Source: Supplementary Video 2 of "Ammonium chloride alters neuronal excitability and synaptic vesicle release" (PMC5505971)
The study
The authors apply ammonium chloride (NH4Cl), routinely used to alkalize intracellular compartments when imaging pH-sensitive fluorescent proteins, to cultured rat hippocampal neurons and test whether it affects membrane potential, intracellular calcium and synaptic vesicles.

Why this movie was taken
It follows synaptic vesicle release with a dye. Neurons (12-18 days in vitro) were incubated for 0.5-1 h with FM1-43, a styryl dye taken into synaptic vesicles by endocytosis; dye is lost when loaded vesicles release, and photobleaching can also dim it. Single greyscale widefield panel, FM1-43 channel only. The bath is changed in sequence: normal Tyrode's saline (label 4K, 4 mM potassium), 5, 10 and 50 mM NH4Cl, a Tyrode's wash, then 90 mM potassium (label 90K) as a strong depolarizing stimulus. Glutamate receptor blockers (NBQX, D-AP5) are present throughout. Images were taken at 0.1 Hz (one per 10 s); the printed clock runs from 0 to 1560 s and the printed label gives the solution. Scale bar 30 µm.

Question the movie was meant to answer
Does FM1-43 fluorescence change during each NH4Cl concentration, the wash and high potassium, and if so when, where and how much?

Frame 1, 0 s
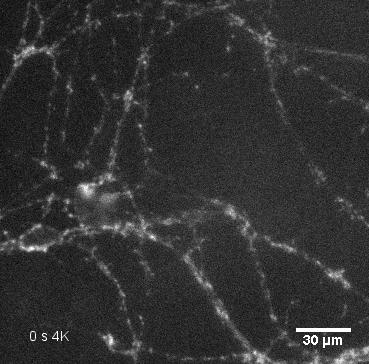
These cultured hippocampal neurons form a network in which axons lie along dendrites and cell bodies, contacting them at small presynaptic boutons filled with synaptic vesicles. When a bouton depolarizes, calcium normally enters through voltage-gated channels and triggers vesicles to fuse and release transmitter; their membrane is then recovered by endocytosis. During the loading incubation, vesicles recycling this way trapped FM1-43, so each bouton now carries a dye store that exocytosis can empty.

The boutons appear loaded and at rest in 4 mM potassium: bright puncta are strung along thin neurites, crowd along thicker processes that are probably dendrites, and outline a rounded, darker profile at lower left, probably a soma studded with synaptic contacts. The broader, hazy patches on the larger body nearby may be dye in endosomes or on membrane, or out-of-focus boutons, so that signal need not be releasable.

Ammonium chloride can alkalinize vesicles as NH3 crosses membranes, while NH4+ can pass through potassium channels and might depolarize the neurons. The experiment asks whether this empties vesicles. Glutamate receptor blockade limits recurrent excitation, and high potassium will show how much dye remains releasable. A single frame cannot show the resting rate of release or bleaching.

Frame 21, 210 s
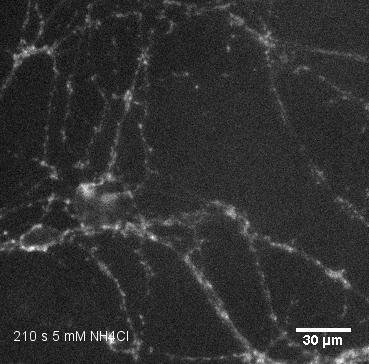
The boutons keep most of their dye-filled vesicles through about two minutes of 5 mM NH4Cl, so this dose triggers no large burst of release. The same puncta remain along the neurites and around the soma at lower left after the label changes between 50 and 70 s, and by 210 s the network has lost only about 5% of its FM1-43. There is no abrupt step, but the loss does quicken, from roughly 0.5% per minute or less in 4K to nearly 2% per minute in NH4Cl. Bleaching at a constant rate should not do that, so a slightly raised rate of vesicle fusion is possible; the baseline lasts under a minute, too short to be sure.

The vesicles may well be alkalinizing already, but FM1-43 reports dye retention, not luminal pH, so that step would go unseen here. NH4+ passes through many potassium channels less readily than K+, so 5 mM probably depolarizes boutons by only a few millivolts, too little to open many calcium channels. The hazy patches on the larger cell body dim in similar proportion, leaving their nature unresolved.

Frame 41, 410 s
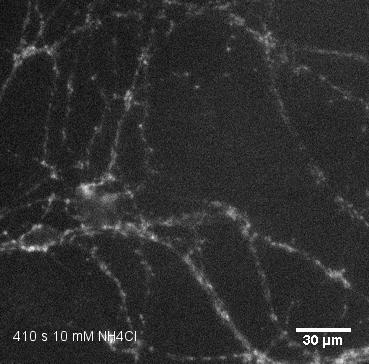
The boutons still hold most of their dyed vesicles after five minutes of 5 mM NH4Cl, and the 10 mM solution has only just begun to reach them, if it has at all. The label changes between 360 and 370 s, but cells in the study's companion movies first respond 35 to 45 s after such a change. By 410 s the network has lost about 11% of its FM1-43, shared across the axons, the thick processes and the small soma, with no step and no group of boutons emptying ahead of the rest.

A strong calcium-triggered discharge would probably drain many boutons within tens of seconds, so calcium entry in 5 mM is presumably small. The steady loss, a little under 2% per minute, fits bleaching plus slow fusion, and part of it may be NH4Cl-driven because the loss in 4K was slower. The hazy signal over the larger cell body dims about as much as the puncta; if that dye is not in synaptic vesicles, its loss favours bleaching as part of the decline. This frame says almost nothing yet about 10 mM.

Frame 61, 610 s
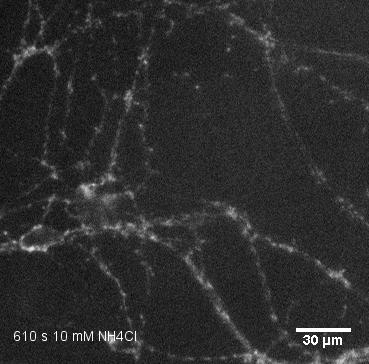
The boutons retain most of their dyed vesicles through about four minutes labelled 10 mM NH4Cl, of which probably more than three reached the cells, so doubling the dose causes no discharge. The same puncta persist along the axons and around the small soma, and by 610 s the network has lost about 16% of its FM1-43. The loss runs at about 1.5% per minute, no faster than in 5 mM, and all parts of the network share it. If NH4Cl is driving some fusion here, its effect does not grow visibly between these two doses.

In cultured mouse hippocampal boutons, 20 mM potassium leaves FM1-43 in place and about 30 mM is needed to unload it (PMC3824072). The depolarization in 10 mM NH4Cl, with NH4+ permeating less well than K+, is probably below that threshold. The haze over the larger cell body has faded by about 20%, close to the rest of the network, so it gives no sign of behaving differently. The puncta keep their sharpness, so defocus is not producing this fade. A substantial dye store remains for 50 mM NH4Cl and high potassium to test, although how much is releasable remains unknown.

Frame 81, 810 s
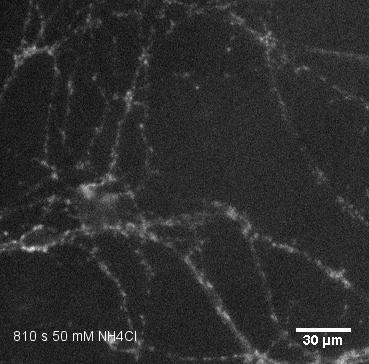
The boutons keep most of their dyed vesicles through the first 140 s labelled 50 mM NH4Cl, perhaps 100 s of it at the cells, so even this dose has not yet triggered a massive discharge. The label changes between 660 and 670 s, yet the same puncta persist along the thick processes, the axons and the small soma's edge. The network has now lost about 22% of its starting FM1-43, only some 6% of it since 610 s, and the loss continues at about 2% per minute without a step. Thin neurites near the two cell bodies look fainter because they share this gradual loss; the puncta remain as sharp as before.

This is a stricter test than before, because 50 mM NH4+ probably depolarizes the neurons appreciably despite its lower permeability through potassium channels. Calcium channels may open only weakly, or the slow depolarization may inactivate sodium and some calcium channels, keeping calcium at the release sites low. Sparse fusion could still hide in the fade, and the exposure is too short to exclude a delayed response. High potassium must show whether the remaining dye is releasable at all.

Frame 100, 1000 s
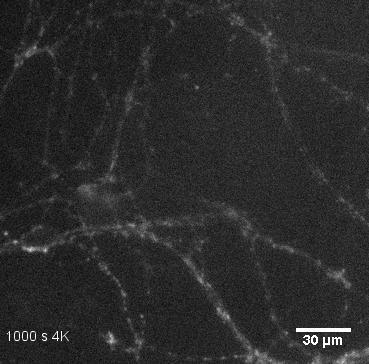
The boutons begin to discharge their dyed vesicles about four minutes into 50 mM NH4Cl, well before the bath is washed. The network still holds about 77% of its starting FM1-43 at 890 s, then falls to 58% by 960 s, the last frame labelled NH4Cl, and to 52% by 1000 s. The label returns to 4K at 970 s, and cells in the companion movies respond only 35 to 45 s after a label change, so nearly all of this loss occurs while the terminals are still in NH4Cl. Washout cannot have started it. The likely cause is calcium-dependent fusion as NH4+ depolarizes the terminals, though this movie does not report voltage or calcium.

All regions begin to lose dye within about 20 s of each other, but unequally: the upper rim of the small soma and many thin axons fade strongly, while that soma's lower edge and the axon below it keep much of theirs. A slight focus shift, perhaps from cell volume change, may exaggerate this contrast, since a few boutons on that axon sharpen. It cannot explain the main loss, because total signal in wide bands around the neurites falls as much as the puncta do. Bleaching is too slow. The long delay may reflect gradual NH4+ entry or calcium build-up, which is a guess.

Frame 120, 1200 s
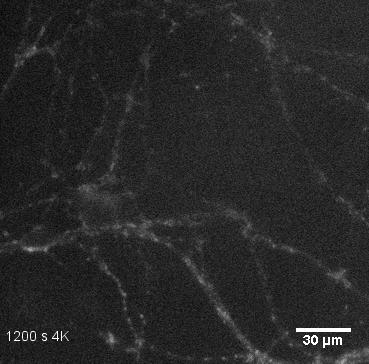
The boutons stop losing dye as NH4Cl leaves the bath. The discharge slows from 52% of starting FM1-43 at 1000 s to about 45% by 1110 s, while the wash should be reaching the cells, then nearly halts at about 43% by 1200 s. Most of the tail is over in under two minutes, and the same puncta remain along the thick processes, on the axon below the small soma and on that soma's lower edge. Repolarization in 4K, closing calcium channels, would end the fusion in this way, although exhaustion of the vesicles that NH4Cl could release would look similar.

The lost signal does not return: the soma's upper rim stays faint. Released FM1-43 cannot be reloaded from a dye-free bath, so this fits true unloading better than a transient swelling, from which some recovery would be expected. The near-plateau also limits bleaching to well under the 1.5 to 2% per minute seen in 5 and 10 mM NH4Cl, unless the remaining dye is unusually stable. Slow fusion therefore probably contributed to that earlier fade. The boutons enter the 90K test with a reduced but still visible dye store.

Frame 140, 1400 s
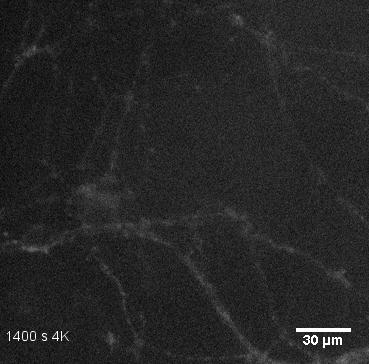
High potassium now makes the boutons discharge part of their remaining dye. By bringing the potassium gradient close to collapse, 90K should strongly depolarize the terminals, open calcium channels and drive vesicle fusion. The puncta hold steady from the label change, between 1260 and 1270 s, until 1330 s, then fade together across the whole network by 1370 s, with little further loss by 1400 s, back in 4K. About a third of the remaining FM1-43 goes, from 43% to 28% of the starting signal. Beaded axons become faint, smoother threads, and an isolated bouton between neurites nearly vanishes. The haze over the larger soma fades less, by about a fifth, so more of that dye is probably non-releasable, and bleaching cannot explain so abrupt a loss. Potassium-induced swelling or defocus may add some blur.

The 70 s before unloading is probably mostly bath exchange, which takes 35 to 45 s in the companion movies. Once it starts, half the loss takes only 10 to 20 s, in keeping with the roughly 15 s time constant at 40 mM potassium in mouse boutons (PMC3824072). The drop in 50 mM NH4Cl was slower but about twice as large, so NH4Cl had probably already spent much of the releasable store.

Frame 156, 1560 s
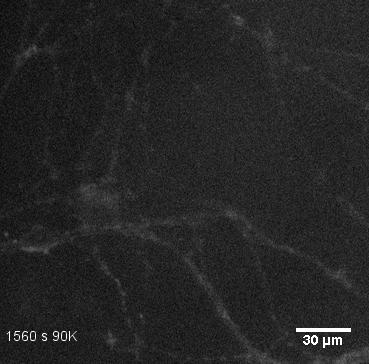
The boutons barely respond to a second 90K exposure, probably because the earlier episodes had already released most of their releasable dye. From the label change, between 1440 and 1450 s, to 1530 s the remaining puncta hold nearly steady, and by 1560 s the network has slipped only from about 28% to 26% of its starting FM1-43, with no network-wide drop like the first. FM1-43-loaded vesicles that have fused cannot regain dye from a dye-free bath, so renewed depolarization could still drive fusion unseen.

This is not a clean second test, however. The 4K interval between the two exposures lasted only about 50 s, hardly longer than the time a new solution seems to take to reach the cells. The terminals may have repolarized only briefly, leaving calcium channels partly inactivated. With a delay like the first, the second 90K would still have arrived by about 1520 s, leaving roughly 40 s in which a comparable discharge should have begun to show. The puncta lost earlier have not returned by 1560 s, which fits dye release. The signal left along the small soma's lower edge, the thick processes and the larger soma is probably mostly membrane, endosomal or resting-pool dye.

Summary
Presynaptic boutons in this network hold FM1-43 in recycled vesicles and lose it when those vesicles fuse. At rest (0 s) they line the axons, dendrites and a small soma. Through 5 mM NH4Cl (label from 70 s), 10 mM (from 370 s) and the first 220 s of 50 mM (from 670 s), the network faded slowly and without steps to 77% of its starting signal. Between about 900 and 960 s, still in 50 mM NH4Cl, it fell to 58%, and the fall slowed through the change to 4K (970 s), reaching 52% at 1000 s and 45% by 1110 s. The signal did not recover and then held near 43% until 1330 s. The first 90K (from 1270 s) was followed by a synchronous, network-wide fall between 1330 and 1370 s, to about 28% by 1400 s, probably because depolarization opened calcium channels and drove fusion. A second 90K (from 1450 s) produced little further change by 1560 s (26%), so most releasable dye was probably gone.

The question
Yes, FM1-43 changes, and the movie answers most of this. In 5 and 10 mM NH4Cl it declines by about 1.5 to 2% per minute, with no step and no clear dose effect: 5% lost by 210 s, 11% by 410 s, 16% by 610 s. That is faster than in 4K at the start or late in the wash (mostly under 1% per minute), so bleaching probably does not explain all of it, though the first baseline is short. In 50 mM NH4Cl the slow fade continues until about 900 s, then the network loses about 40% of its remaining signal by 1110 s. This is the largest loss of the movie. Most of it precedes the wash, and it is strongest in thin axons and the small soma's upper rim. The wash brings a plateau, not recovery. The first 90K removes about a third of what remains, faster but with a smaller total. Focus shift exaggerates some local contrasts but cannot explain the late NH4Cl loss, since signal summed over wide bands falls equally. The movie supports vesicle release late in 50 mM NH4Cl, but it is one field without a calcium-free or time-matched control.

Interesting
First, the large loss came about four minutes after the 50 mM label, far longer than the 35 to 70 s that solutions seem to take to reach the cells. Gradual NH4+ loading, slow calcium build-up or late onset of firing could set the delay. Its timing rules out rebound on washout as the trigger. I have moderate confidence in NH4Cl-driven release and low confidence in the mechanism. Simultaneous calcium and voltage imaging, with calcium-free and longer exposures, would separate these.

Second, boutons on one soma differed: the upper rim fell from 87% to 38% of its starting signal between 880 and 980 s, while the lower edge fell only from 81% to 65% and was still visible at 1560 s. Release probability or resting-pool size may vary between inputs, but the surviving edge may sit better in focus. I have low to moderate confidence. Per-bouton unloading in z-stacks, followed by synaptophysin staining, would test it.

Third, haze over the larger soma lost about as much as the network in 50 mM NH4Cl but less in 90K, and outlasted both 90K exposures. It is probably a mixture of out-of-focus boutons with membrane or endosomal dye; I have low to moderate confidence. A dye scavenger such as ADVASEP-7, calcium-free controls and an endosome marker would help.

